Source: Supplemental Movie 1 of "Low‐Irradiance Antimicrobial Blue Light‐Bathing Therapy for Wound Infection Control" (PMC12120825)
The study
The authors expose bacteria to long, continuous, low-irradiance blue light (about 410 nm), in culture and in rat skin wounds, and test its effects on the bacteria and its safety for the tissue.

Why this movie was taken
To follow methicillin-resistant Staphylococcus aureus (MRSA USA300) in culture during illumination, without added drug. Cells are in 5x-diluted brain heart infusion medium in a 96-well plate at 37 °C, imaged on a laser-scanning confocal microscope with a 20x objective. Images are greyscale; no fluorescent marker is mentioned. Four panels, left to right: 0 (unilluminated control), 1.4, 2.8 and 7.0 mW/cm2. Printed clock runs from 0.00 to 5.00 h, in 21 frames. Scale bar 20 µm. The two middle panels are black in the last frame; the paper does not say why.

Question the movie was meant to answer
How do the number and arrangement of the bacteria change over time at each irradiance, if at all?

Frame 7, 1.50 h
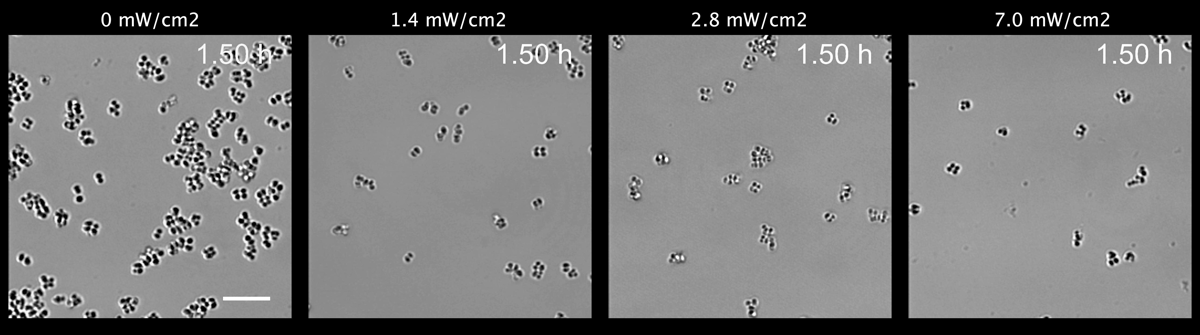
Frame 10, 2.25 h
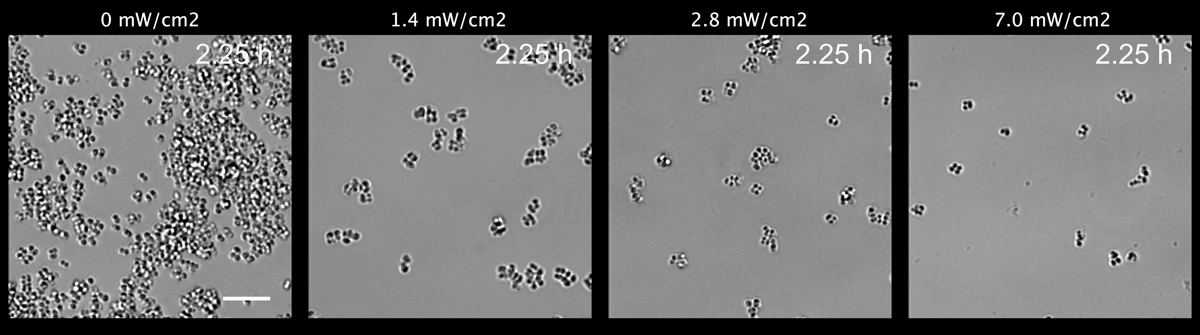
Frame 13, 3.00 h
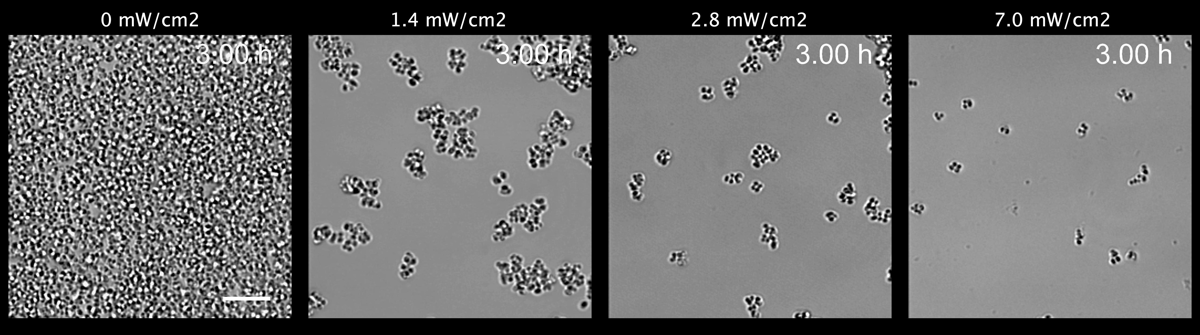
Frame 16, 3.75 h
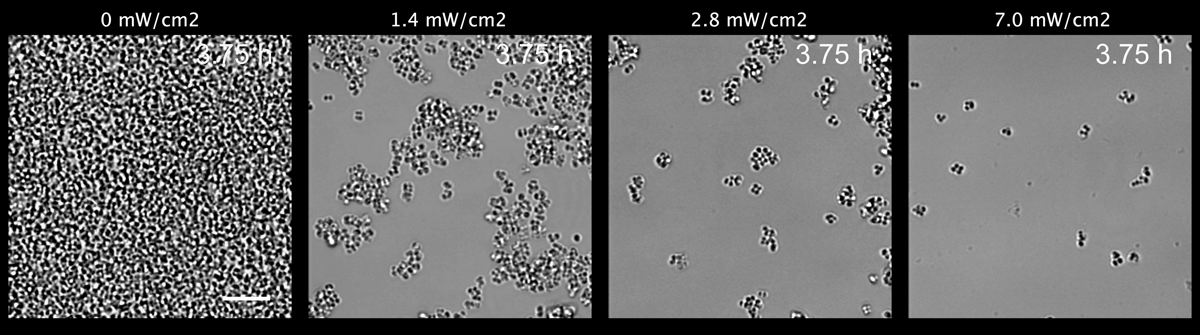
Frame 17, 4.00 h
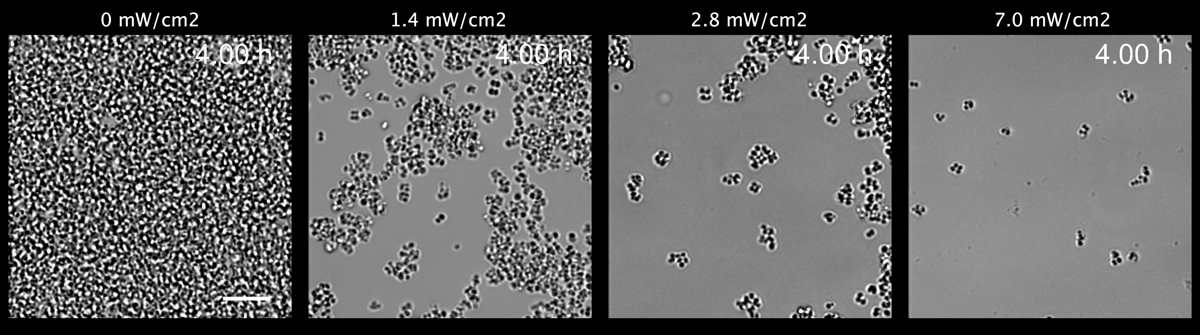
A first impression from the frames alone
Neighbours under one nominal irradiance either keep dividing or stop. Seen: a clump that began as a pair near the upper edge grows in place to well over a dozen cells, while an adjacent foursome stays a foursome and most interior groups stall. Inference: near a threshold irradiance, small differences in porphyrin content, catalase, pigment or growth state could push lineages into opposite outcomes, so the population response would be bistable rather than uniformly slowed. Uneven light or added settlers remain alternatives, although the foursome is very close by.

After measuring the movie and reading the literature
Near-threshold light: one clump grows, neighbour stalls
At 2.8 mW/cm2 of blue light, one MRSA group about 10 µm from a stalled foursome grew again after about two hours, but across 15 tracked groups the growth is graded and stronger near the field edge, not split cleanly into two fates.

The test the claim needs most came out against it. If groups of MRSA at 2.8 mW/cm2 of 410 nm light chose between dividing and stopping, their growth should fall into two classes. Area growth of 15 tracked groups from 2.0 to 3.5 h is instead graded: 10 of 15 below 1.2 fold, then 1.30, 1.34, 1.54, 1.77 and 2.21. Growth also falls with distance from the field edge (Spearman -0.73, n = 15), although this is post hoc and edge groups are also most exposed to arrivals. No replicate at 2.8 without scavenger exists among the movies, and irradiance, ROS, porphyrin, catalase and inheritance cannot be read here.

The observation itself stands. One group landed as a pair between 0 and 0.25 h, became a foursome, paused until about 2.75 h and then rose from about 4 to 15-16 visible cells by 4 h, 3.3 fold in area from 2.0 h. A foursome 10 µm away stayed at 3-4 cells. The two lie equally far from the edge, so the edge trend does not explain this pair. It is one pair. Division in place is likely from the stepwise counts, but blurred cells lie over the grower at 2.25-2.75 h and a whole clump lands elsewhere in the panel between two frames.

Most of the added cells are not interior. From 2.0 to 4.0 h cover rises about 15 fold at the right edge, 6 fold at the bottom and over 3 fold at the top, against 1.35 fold in the centre and 1.6 fold at the left. No other panel shows a comparable excess. Cells arriving from a denser region outside, or extra scanning-laser dose inside the square, could do this; the imaging wavelength is not stated, and violet or blue imaging can arrest bacteria (PMC7193368).

Irradiance matters in the expected way: all 9 tracked groups at 7.0 are static and tracked groups at 1.4 grow. A non-growing group in the catalase mutant at 1.4 looked like a parallel, but non-growing cells are also seen in two unlit panels, so it carries no weight.

The paper pools cells into one curve and a 128 min doubling time; its Figure 1e shows the crowded edge without comment. That the 128 min averages unlike groups is inference. The nearest opened work is E. coli under peroxide, where neighbours set who arrests (PMC10935545). What remains is a modest new case, of unknown cause.

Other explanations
1. Settling on the grower of cells shed from the top clump or suspension. For: landings seen at f16, blurred cells on the grower at f10-12, contact with the top clump by f17. Against: gradual rise in place, none on the foursome. About 0.25.
2. Different history. For: the grower landed between 0 and 0.25 h and is the only such group (n = 1). Against: short delay; earlier light exposure unknown. About 0.2.
3. Position: lower effective dose or more supply near the edge. For: rho -0.73; edge cover excess strong only in this panel. Scanning-laser dose inside the imaged square is one candidate, since violet/blue imaging arrests bacteria (PMC7193368). Against: imaging wavelength not stated; no such edge excess in the unlit or 1.4 panels; the pair is at equal edge distance. Lamp unevenness over 10 µm is implausible (inference). About 0.6 for the field pattern, 0.1 for the pair.
4. Mutual peroxide protection by neighbours, as in E. coli (PMC10935545). For: the grower is nearer the large top clump. Against: the interior cluster of about 13 cells stalls (1.18). About 0.15.
5. Inoculum cells that do not grow even without light. For: 2 such cases seen unlit. Against: the foursome and most stalled groups had first grown from fewer cells, and the tracked groups away from the clock text grew at 2.8 with scavenger. About 0.1.

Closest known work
Nearest: PMC10935545 (opened at passages). E. coli under peroxide: neighbouring and sister cells differ, some arrest and some recover, because neighbours scavenge peroxide. Same: short-range differences under oxidative stress. Differs: species, stressor, measured mechanism, large n.
PMC5847335 (opened at passages): E. coli microcolonies near MIC of bactericidal drugs have random fates without heritable resistance; bacteriostatic drugs give uniform growth. Differs: antibiotics.
PMC6298785 (opened at passages): growing and non-growing E. coli coexist under peptide LL37.
PMC6698664 (opened at passages): peroxide causes a dose-dependent lag, then recovery, in bulk E. coli.
PMC7193368 (opened at passages): violet/blue imaging light arrests bacteria.
PMC6603016 (opened at passages): S. aureus tolerance after repeated sub-lethal blue light.
PMC5072716: abstract opening only.
What is left as new: one divergent pair of S. aureus groups under continuous low blue light, and an unreported edge-weighted growth pattern in one field. Three blue-light searches (33 touch this) showed no per-group S. aureus blue-light time-lapse among the titles returned.

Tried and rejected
First window-area measurement was void because hole filling caught the panel frame; redone. Automated ratios near clock text, panel borders and merged clumps were not used. One flagged unlit non-grower in the main movie was the scale bar. Two other unlit non-growers were confirmed by eye, which removed the catalase-mutant parallel. The two-fate distribution test and the position test both went against the first reader's reading. Edge-versus-interior cover was measured in all panels of three movies: strong excess only at 2.8 without scavenger. The edge trend is post hoc, and edge groups are also the ones most exposed to new arrivals. Arrivals flagged in the 7.0 panel were not followed.

